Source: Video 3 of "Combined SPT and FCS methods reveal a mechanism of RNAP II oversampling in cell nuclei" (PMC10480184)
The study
The authors combine single-particle tracking (SPT) and fluorescence correlation spectroscopy to measure how RPB1, the catalytic subunit of RNA polymerase II, moves in nuclei of living human U2OS osteosarcoma cells.

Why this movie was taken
It is a separate experiment from the sparse-label SPT, meant to image RPB1 over a whole nucleus. The cells stably express amanitin-resistant RPB1 fused to a Halo tag, kept under α-amanitin to suppress endogenous RPB1. The Halo tag is labelled with the dye JF549 at 10 nM, far more than the 0.1 nM used for SPT. No transcription inhibitor is mentioned. From the text, this file is the raw data, without tracks or summed detections; the match rests on file number and the absence of overlays. Single panel; bright signal on black is JF549 (RPB1), and the black-red-yellow scale is presumably intensity. Inclined-sheet (HILO) illumination, 37 °C. The experiment is described as a 10 s movie; the SPT setup runs at 10 ms per frame, but the frame interval of this file is not stated, and many frames are repeats. No clock or scale bar visible.

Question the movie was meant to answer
How is RPB1 signal distributed across the nucleus, and does this distribution change over time?

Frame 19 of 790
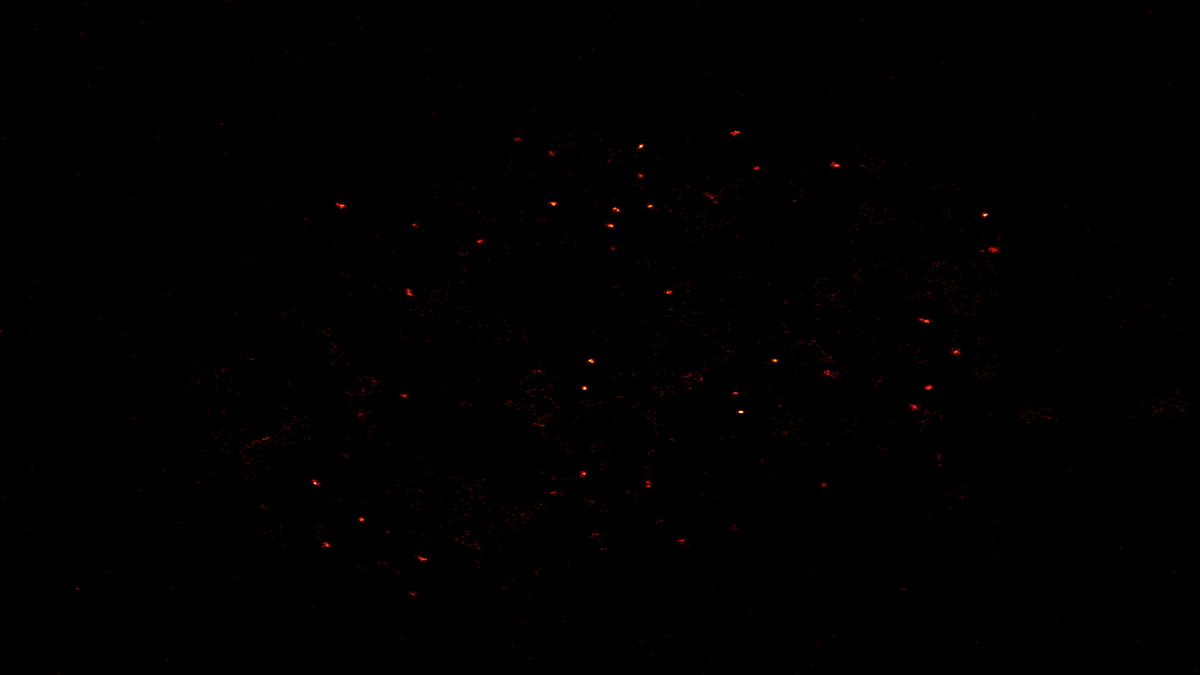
RNA polymerase II transcribes protein-coding genes, and its catalytic subunit RPB1 is the part being followed in this human U2OS nucleus. From other work, polymerases search the nucleoplasm by diffusion, often bind chromatin only briefly, and stay for minutes when they commit to elongating a gene; some also gather in short-lived clusters. Because α-amanitin suppresses endogenous RPB1, the Halo-tagged resistant copy should be doing most of the cell's transcription. The movie asks where this pool sits across the nucleus and whether the pattern changes over seconds, with no inhibitor mentioned.

At this moment, RPB1 appears as a few dozen compact foci scattered through a broad oval, presumably the nucleus, with very few outside. The sharp foci are probably polymerases that moved little during the exposure, as chromatin-bound molecules would, whereas the faint grainy patches could be fast-diffusing or out-of-focus molecules, or noise. No single region dominates, although focus-poor gaps lie between them; some might be nucleoli, where RNA polymerase I works, but one frame cannot establish that. Such sparse foci are surprising at 10 nM dye, so many fluorophores may be dark or bleached, and a single focus could hold one molecule or several. Only persistence or recurrence at the same sites will separate bound molecules or clusters from passing ones.

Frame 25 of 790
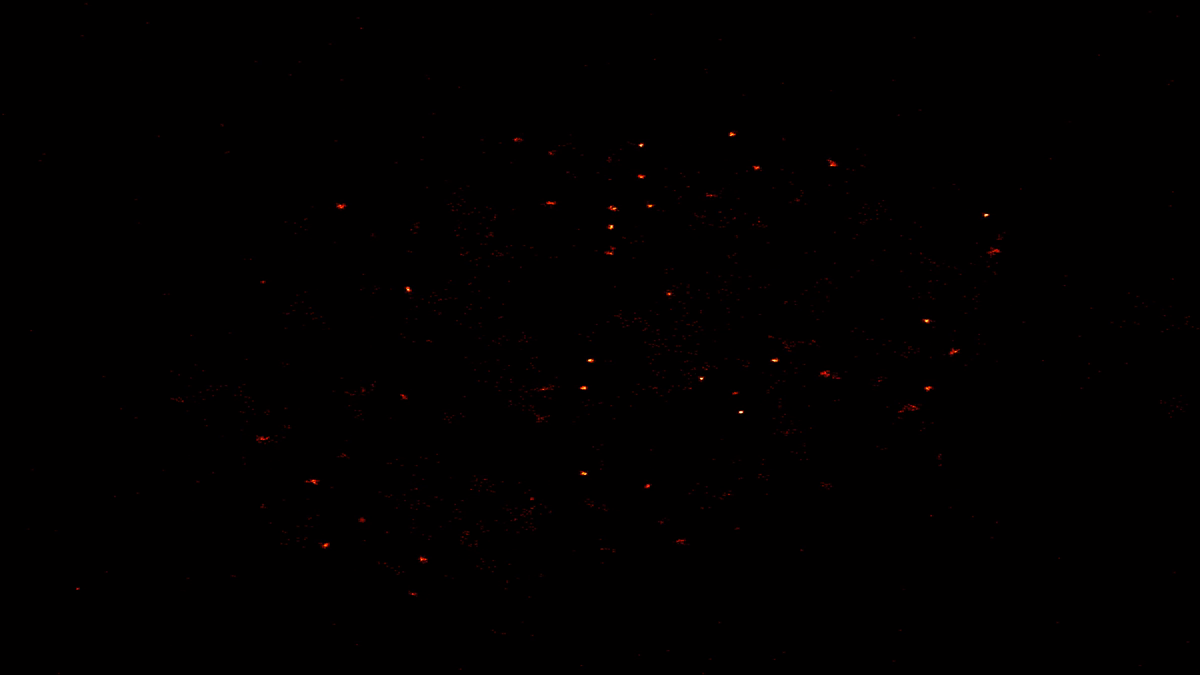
Most of the RPB1 seen as sharp foci stays put over this interval: the bright pair near the nuclear centre, the vertical group toward the upper edge and several foci along one flank all keep their places. This favours polymerases held on chromatin or in clusters, since freely diffusing RPB1 would probably leave a spot within tens of milliseconds. Each image appears to pool about ten file frames, so this one still shares roughly 40% of its signal with frame 19. If the file spans the stated 10 s, the interval is under 0.1 s, far too short to separate brief binding from elongation.

A minority turn over. One compact focus emerges within a grainy patch near the centre and remains, consistent with a molecule binding there or a dark dye recovering. Other foci fade or break into diffuse grain, as release, local motion, defocus or bleaching could each produce. Because some patches and foci replace one another, that grain is unlikely to be only noise. The overall distribution is unchanged. Pooling spreads any abrupt binding or loss into a ramp of about ten frames, so gradual changes here may have been sudden.

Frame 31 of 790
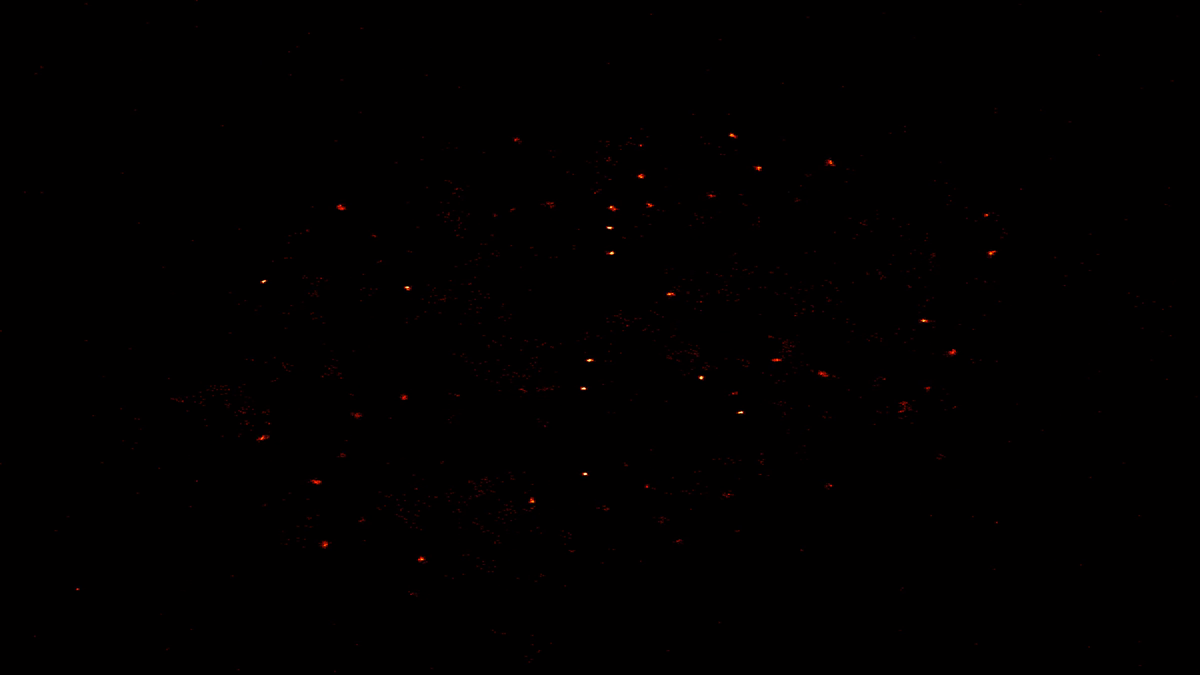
RPB1 keeps the same overall pattern over this interval, while individual foci gain or lose signal in place. The central pair, the lone focus below it and most of the vertical group hold position, which adds support for polymerases tethered to chromatin or in clusters.

RPB1 signal rises at a few sites that were already faintly marked: a focus on the left nuclear flank, one inside a lower grainy patch, and the lowest member of the vertical group, which tightens from a smear into a compact spot. That tightening could be a polymerase becoming less mobile as it binds, although return to focus would look similar. Brightening in place could also mean another molecule joining or a dye recovering. Meanwhile RPB1 dims at the top of the vertical group, on the right flank and near the lower edge, by release, bleaching or defocus. Losses scattered among gains suggest local turnover rather than nucleus-wide redistribution. The left-flank focus and the lost top member change over about as many frames as each image pools, so a single molecule arriving, leaving or switching its dye in one step would explain them.

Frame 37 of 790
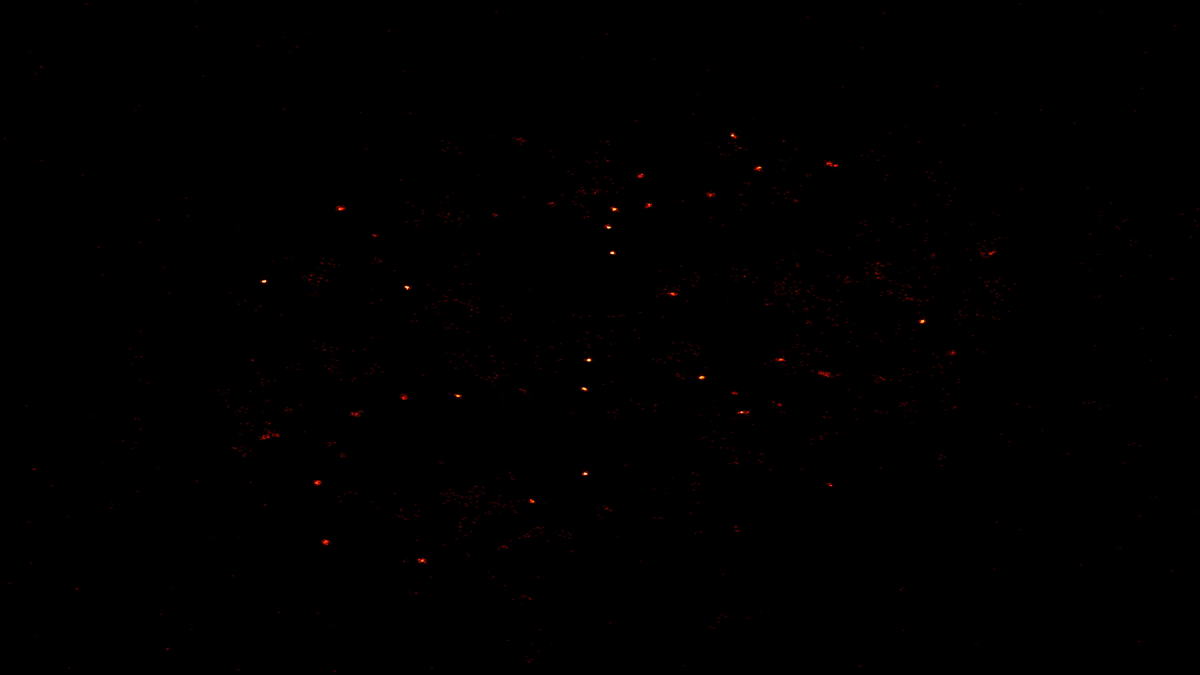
RPB1 continues to exchange locally around a stable set of sites. The central pair, the focus below it and most of the vertical group stay in place, extending the evidence for polymerases held on chromatin or in clusters. The clearest gain is left of the central pair, where a barely visible site brightens steadily into a compact focus. A polymerase settling there, more molecules joining or a dye recovering would all fit. The vertical group's upper smear and a right-flank focus also sharpen, as reduced motion or better focus could do.

Elsewhere on the right flank, RPB1 foci dim or vanish while faint grain spreads nearby; released, mobile polymerase is possible, but bleaching plus unrelated arrivals would look the same. Two other foci stretch or become doublets, suggesting a close second molecule or a small local displacement. These gains and losses are graded rather than one abrupt step, so temporal averaging may be blurring faster binding and release.

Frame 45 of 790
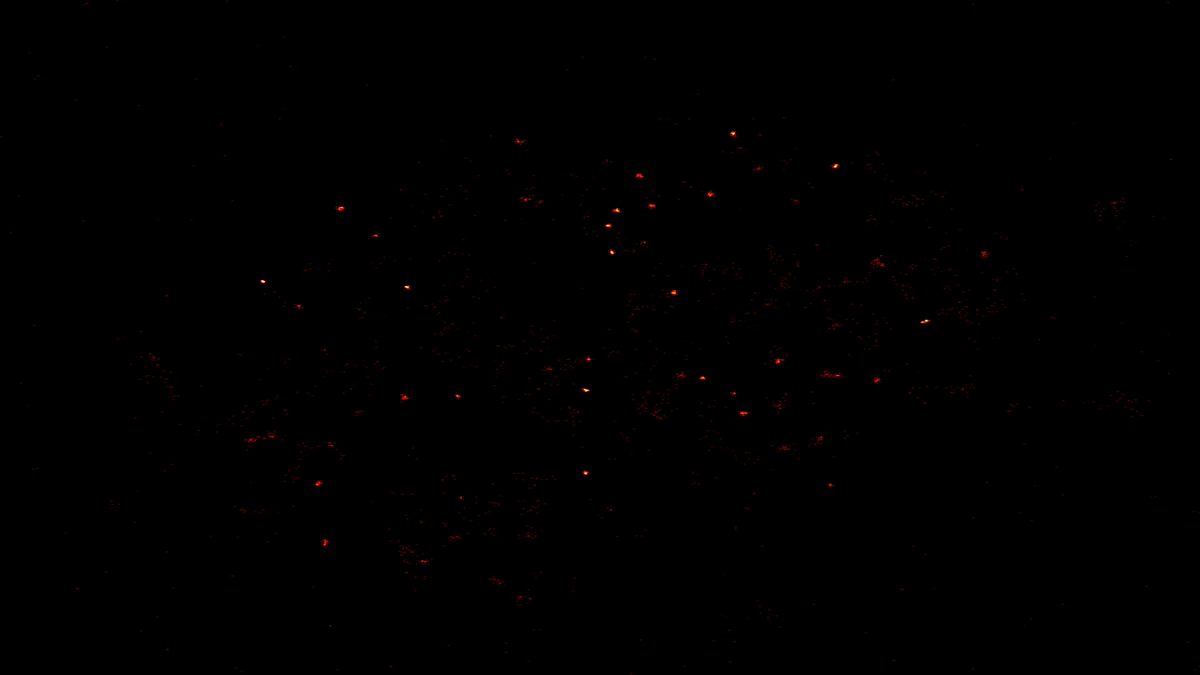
RPB1 keeps its long-lived sites across the nucleus while the signal at several of them weakens. The vertical group, the lower member of the central pair and the lone focus below remain in place, as expected for polymerases held on chromatin or in clusters. The pair's upper member dims late in the interval, as does the focus to its left that had just brightened, so that gain need not mark a lasting commitment to elongation. Near the lower edge, one focus disappears and another fades into grain, through release, bleaching or defocus.

In the upper-right doublet, the outer member brightens as the inner one fades, leaving one compact focus. Two neighbouring molecules changing independently, or one making a small hop, would both fit. The top of the vertical group stretches and then re-forms slightly displaced, probably local chromatin motion or molecular exchange. Faint new foci appear elsewhere, so turnover remains scattered rather than becoming a nucleus-wide shift.

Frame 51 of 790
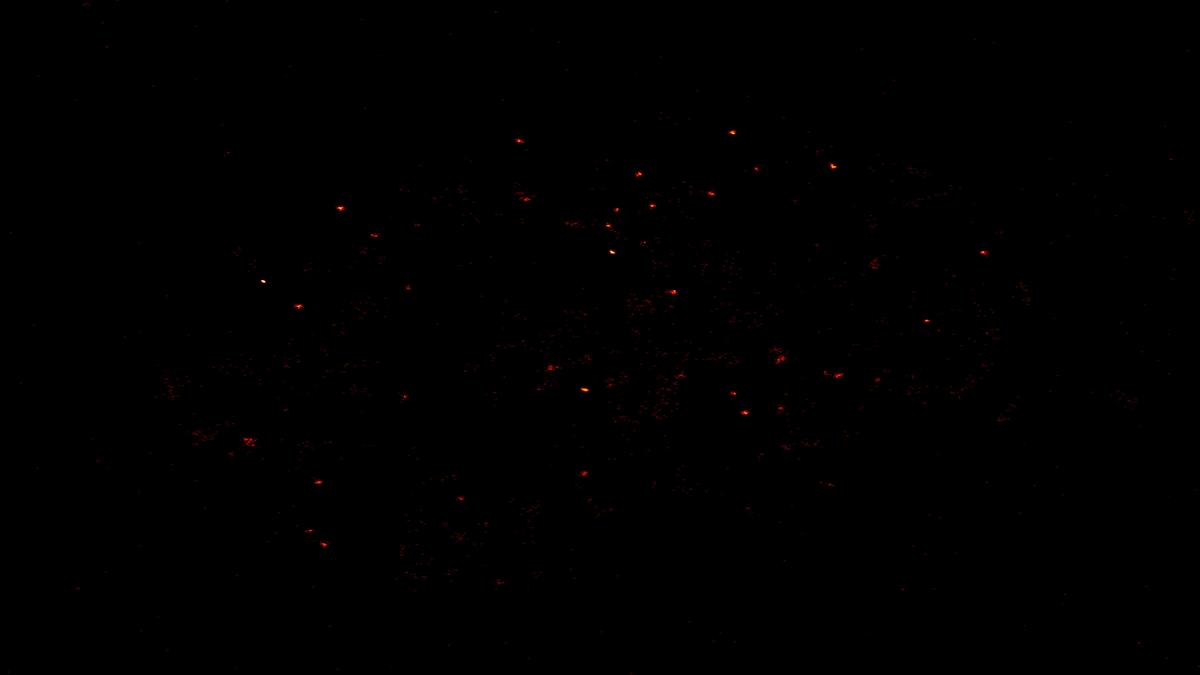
RPB1 signal falls at six of the sharpest sites almost together, so exchange here brings a clear net loss: the brightest foci drop from about a dozen to six. The central pair loses its upper member, which had been dimming, while its lower member holds. The upper two members of the vertical group fade, as do the focus that had emerged near the centre and bright ones on the upper left and right flank. Several other bright foci stay sharp, including the vertical group's lowest member, so a nucleus-wide loss of focus is unlikely. Most of these drops take only about as long as the averaging, as expected if each site loses one polymerase, or one dye, in a single step; their coincidence may be chance.

The lone focus below the centre weakens and broadens. RPB1 rises at only a few weaker sites, on the left flank, just left of the central pair and on the far right, where a smear tightens into a spot; binding, better focus or dye recovery would fit. Faint grain also spreads around the centre near the lost focus, possibly mobile polymerase, but nothing links it to those molecules.

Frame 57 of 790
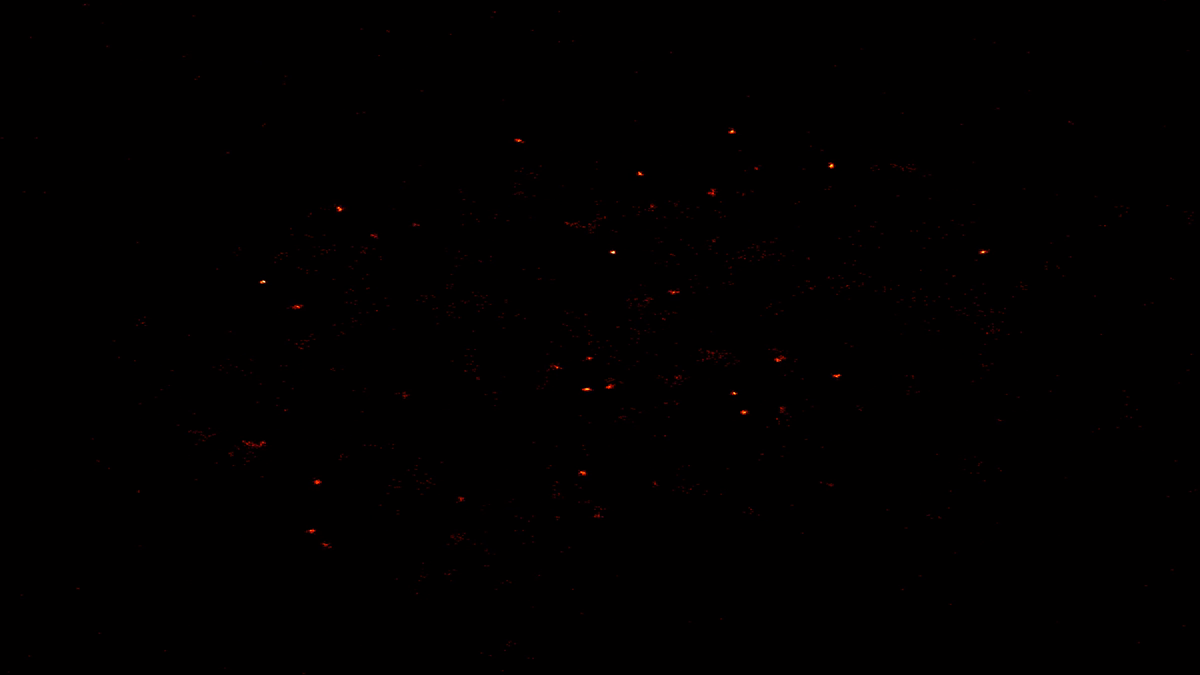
RPB1 gains bound-looking signal around the nuclear centre while sites higher in the nucleus lose theirs, so local turnover continues within an otherwise stable pattern. Beside the surviving member of the central pair, a loose grainy patch gives way to a compact focus that persists, and a weaker one appears just above that member. Polymerase binding at these sites would fit, but so would refocusing or dye recovery, including blinking if the upper site is where the earlier focus was lost.

The vertical group's upper two members finish fading, the second leaving only a faint grainy streak, whereas its lowest stays bright. Such neighbours behave as independent molecules or small clusters, not as one unit released together. A far-right focus also dims and disappears, by release, bleaching or defocus.

The lone focus below the pair recovers brightness and tightens, so its earlier weakening was not permanent loss. Reversible dimming makes brightness alone a poor measure of residence.

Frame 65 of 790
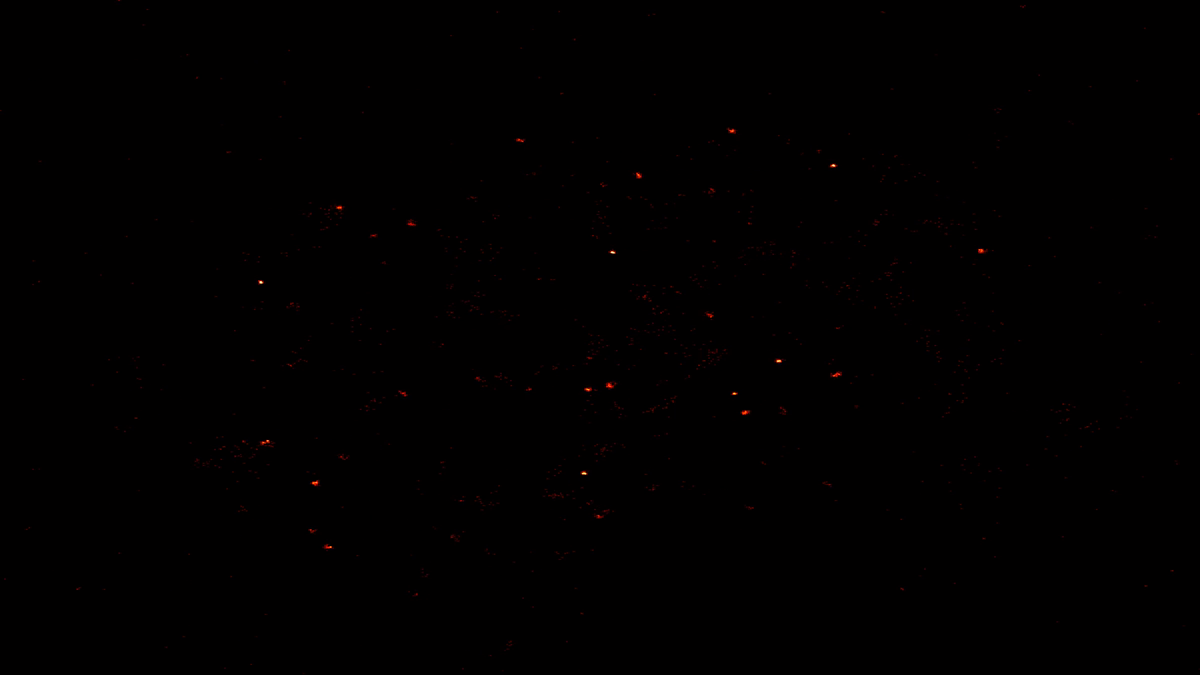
RPB1 becomes more tightly confined at several existing sites while weaker sites empty faster than new ones fill, so visible foci fall from about 28 to 22 without shifting to another part of the nucleus. Right of centre, a broad focus tightens early into a bright spot that holds, and a grainy smear on the lower left flank gives way to a compact doublet at one end. The lone focus below the centre also sharpens further. A polymerase capturing a steadier chromatin contact would fit each case, as would refocusing.

Near the centre, the original member of the pair dims while its newer neighbour persists, which favours bound polymerase there over a passing molecule. The weak focus above them nearly disappears, so any binding there was brief or its dye went dark. Higher up, one focus fades before another appears a short distance away; a hop is possible, but independent loss and arrival are equally plausible. In the lower-left pair, one member dims as the other brightens, again suggesting independent neighbours.

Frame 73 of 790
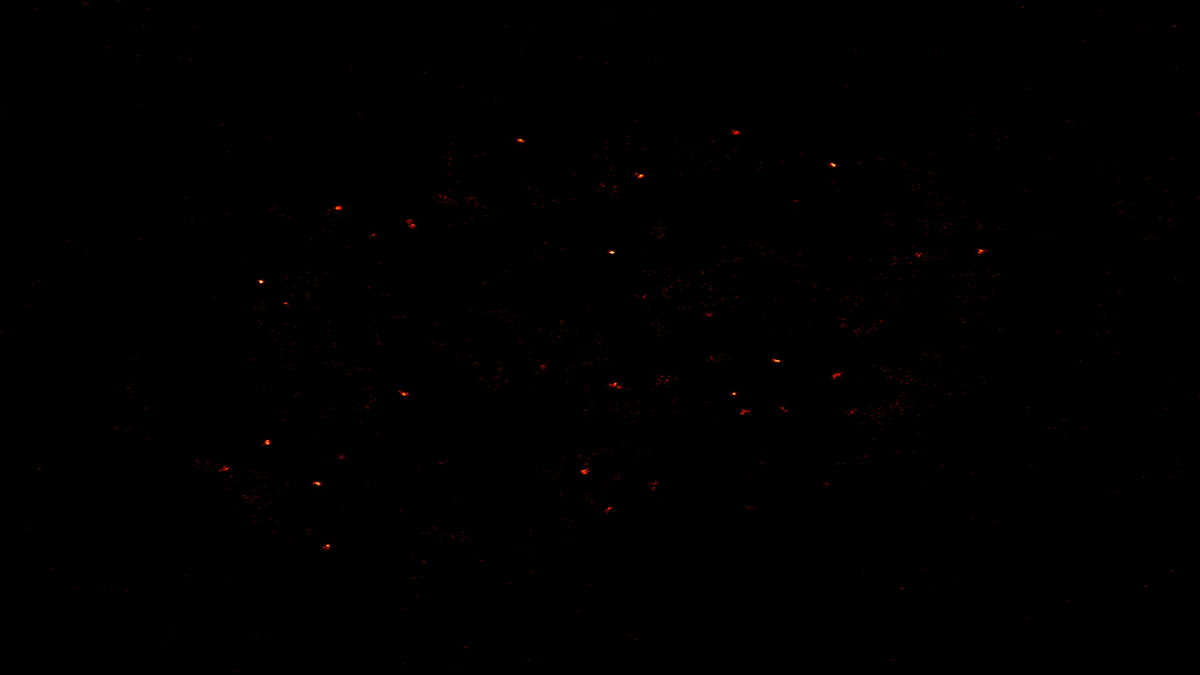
RPB1 keeps a stable set of bound-looking sites, but the apparent confinement at them proves reversible. The lone focus below the centre, which had just sharpened, broadens and dims early in the interval and stays that way. My earlier suggestion that it had captured a steadier chromatin contact is therefore weaker; local chromatin motion, small changes in focus or a second nearby molecule could all make it tighten and loosen. Near the centre, the left neighbour fades in steps and is lost while the right one remains, stretched, again as if each site loses its own few polymerases.

The lower-left doublet resolves into a single focus, and a weak one emerges in the grain beside it; another appears on the right flank. These may be mobile polymerases binding, though refocusing or dye recovery remains possible. Several foci along the upper edge tighten while one loosens and shifts slightly. The vertical group's lowest member barely changes, making it among the better candidates for stable binding. The nucleus-wide distribution is unchanged.

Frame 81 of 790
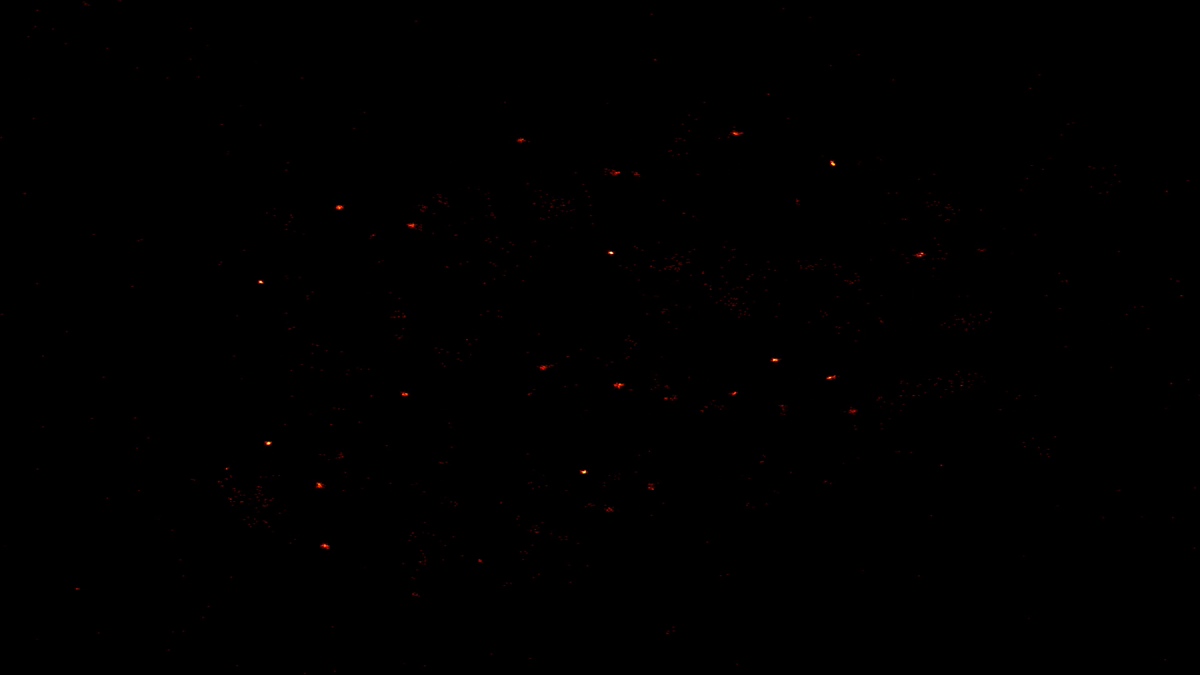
RPB1 again tightens and loosens at sites it already occupies, while weaker sites empty and the nucleus-wide pattern holds. The lone focus below the centre regains its compact, bright form, so its earlier broadening did not mark release. A polymerase still tethered there, fluctuating with local chromatin or with focus, fits better than repeated unbinding and return.

Near the upper edge, one focus weakens as grain gathers just left of it; that grain condenses into a focus while a faint remnant persists at the old site. The two overlap for no longer than each image averages, so one molecule hopping and an independent loss plus arrival would look the same. Similarly, the outer of two far-right foci fades almost completely as the inner one strengthens, but their separation argues for unrelated molecules.

RPB1 also disappears from a right-of-centre site that had been among the brightest, and from the lower-left flank, leaving faint grain, by release, bleaching or defocus. The vertical group's lowest member again stays bright, strengthening its case for stable binding.

